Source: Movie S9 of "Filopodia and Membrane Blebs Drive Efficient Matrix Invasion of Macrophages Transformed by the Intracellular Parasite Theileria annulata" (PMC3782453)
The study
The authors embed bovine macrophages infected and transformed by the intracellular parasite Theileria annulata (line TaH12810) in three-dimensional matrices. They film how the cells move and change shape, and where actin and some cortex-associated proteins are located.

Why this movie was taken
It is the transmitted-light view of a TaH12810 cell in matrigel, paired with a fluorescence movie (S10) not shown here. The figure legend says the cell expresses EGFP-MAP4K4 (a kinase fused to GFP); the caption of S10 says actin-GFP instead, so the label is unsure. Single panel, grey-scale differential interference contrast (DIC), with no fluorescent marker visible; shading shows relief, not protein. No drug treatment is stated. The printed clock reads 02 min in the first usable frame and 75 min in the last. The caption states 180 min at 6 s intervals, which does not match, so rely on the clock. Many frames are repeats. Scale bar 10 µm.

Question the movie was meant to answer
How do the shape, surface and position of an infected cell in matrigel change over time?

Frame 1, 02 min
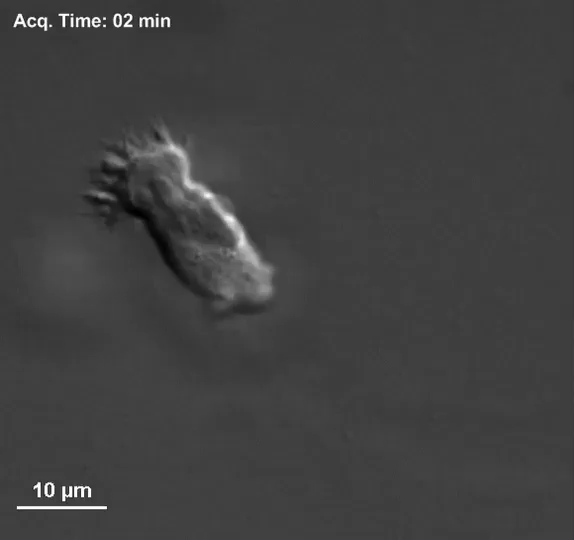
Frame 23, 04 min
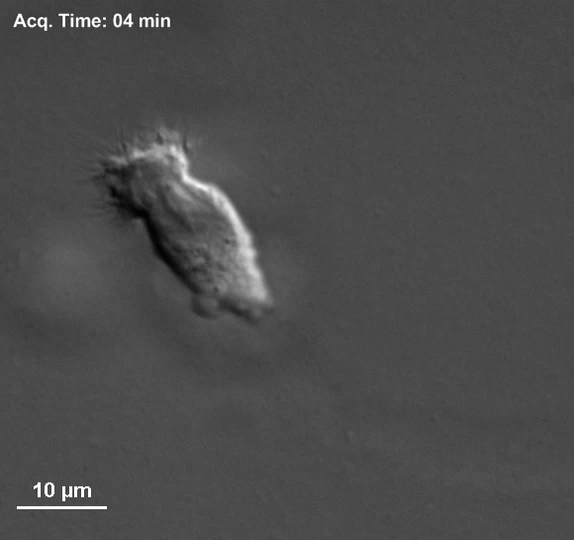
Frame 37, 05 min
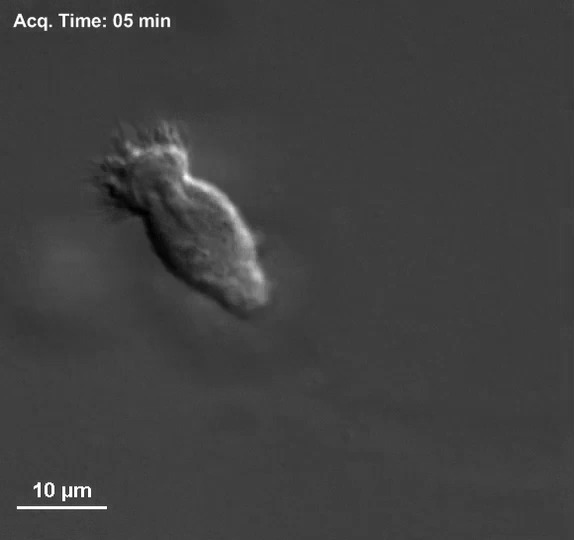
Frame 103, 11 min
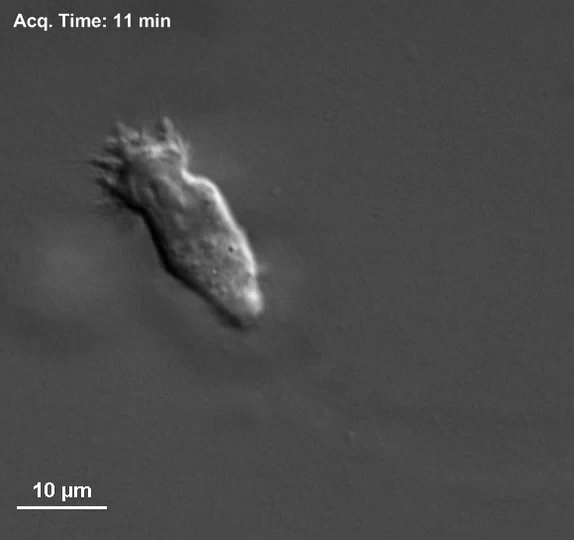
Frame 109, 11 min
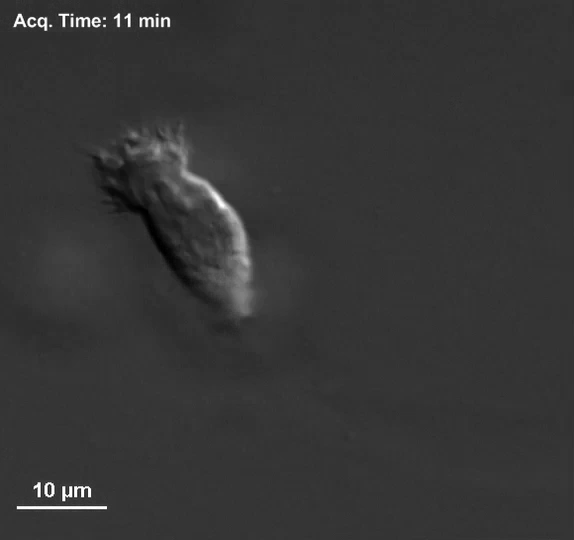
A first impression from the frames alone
Neck ahead of the waist shows no obvious large bleb for over 70 minutes, while the body blebs repeatedly behind it. Seen: in the sampled frames the short neck keeps a smooth outline and bears only crown spikes and fingers. Broad blisters, lobes and scalloping arise behind the waist, some directly behind it at 8-12 min. Established: pressure-driven blebs need both internal pressure and weak cortex-membrane attachment. Inference: either the neck cortex is much better linked to the membrane, or the large nucleus-like compartment behind the waist partly isolates the neck from rear pressure, like a loose plug. The second idea is unusual because the nuclear piston described in lobopodial migration raises pressure ahead of the nucleus, whereas blebs here stay behind it.

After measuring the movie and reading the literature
No large blisters seen on one cell's neck
In one parasite-infected macrophage no large surface blister was seen on the visible side of the short neck while the body and rear blistered, but the surface just behind the neck was also mostly quiet, and the cause was not tested.

The first reader saw that the neck between the spiky crown and the waist stays smooth while the body behind it blisters. The test that should have proved this did not: an automatic contour detector fired in 32 of 268 frames on the right neck, where crown-base knobs and spikes intrude and were not sorted one by one. What remains is a count by eye in one cell: no large bleb on the right neck in all 268 distinct frames, against at least ten flank episodes, such as frames 7-9, 67, 73, 85 and 113. The left neck is hidden. Small rounded features of about 1 um or so do appear on the right neck (frames 161-191, 503-509, 767-787). Mid-body blebbing is most frequent early and partly returns at the end, so '70 minutes' overstates the contrast.

Behind the waist, right-side detector hits run 3, 4, 9, 7, 6, 20, 38 and 70 frames per 1.7-um bin. The strip just behind the waist is thus nearly quiet on the right (5 distinct frames of 268) and activity climbs to the rear. On the left that strip shows 15 frames, all late and partly contour failures. A barrier at the waist is not what the right side suggests.

The paired fluorescence movie S10 shows the same cell. Its label, GFP-MAP4K4 or actin-GFP, is about twice as strong along the neck as in mid-body and falls across the waist. Yet behind the waist it is almost flat (edge band 66, 63, 57) while bleb hits rise several-fold, so the label does not account for where body blebs form. Widefield blur and thickness add doubt.

The source paper reports F-actin under the neck membrane, an actin ring at the constriction and ERM proteins in the neck, and shows this cell in Fig. 4B. It places blebs where the cortex is less stiff and has rear contraction raise front pressure. It also finds ERM in bleb cortex and tail. Of four other cells' movies, only S14 is compatible: a smooth waist, with blebs at front and tail. S6 shows large front blebs.

Seen: the smooth visible neck and the label step, in one cell. Untested: any cause. A reinforced front cortex (about 0.45) and a merely short, half-hidden, quiet region (about 0.4) are nearly equal. A nuclear plug is not excluded but has little support (about 0.05). Figs S1-S3 were not opened. Interest is low.

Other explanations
1. No special neck: a short, concave, half-hidden region with few chances to bleb, continuous with the quiet front of the body (about 0.4). For: right 0-30 px behind the waist has 5/268 hit frames; the neck is about 2-3 um long (visual); the left neck is hidden. Against: the label does differ across the waist, though this need not affect blebbing.
2. Nucleus-like compartment as a loose plug (about 0.05). For: a large compartment lies behind the waist and the large blebs lie behind it. Against: on the right, hits rise rearward and not at the waist; knobs occur in the crown (frames 61-65), though perhaps actin-driven; in S14 front filopodia and tail both bleb (1 cell); the paper's model sends rear pressure forward (Fig. 5F). DIC does not measure pressure and nucleus identity here is inferred.
3. Matrigel pore clamps the neck (about 0.05). For: the paper describes pores with a neck of maximal compression. Against: the waist shifts about 35-40 px (4 um) with the cell; stage or matrix drift was not separately measured.
4. Sampling, repeats, or blebs out of focus (about 0.05). Repeats and sampling are excluded by viewing all distinct frames; blebs above or below focus are not.

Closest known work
PMC3782453 (opened), the nearest: same cell in Fig. 4B; actin- and ERM-rich neck; pressure-driven blebs at sites of reduced cortical stiffness. Left as new: only the description, in 1 cell and by eye, of no large bleb on the visible neck with body blebs behind it.
PMC3953445 (opened, keyword passages): same group, MAP4K4 in leading-edge lamellipodia and invasive protrusions in matrigel; no neck-versus-body bleb map in the passages returned.
Abstract openings only, leads and not tests: PMC5532237, Dictyostelium blebs preferentially from concave regions, opposite to a quiet concave neck; PMC12699424, linker proteins direct blebs to where linker is low; PMC4598863, a resilient actin sheath in the Dictyostelium rear impedes blebs.
The nuclear piston search returned nothing relevant, so that comparison was not checked in print.

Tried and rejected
First texture segmentation leaked into the background. Width-minimum waist failed late and was replaced by a right-edge minimum. The contour detector as proof of a bleb-free neck failed: 32/268 neck frames fire. Left neck dropped as hidden. A display-saturated S10 view was replaced by lower gain and raw values. S9/S10 pairing by frame number is assumed; shapes agree but individual blebs need not coincide. 'Seven hits' just behind the right waist double-counted frames; the right figure is 5 distinct frames.

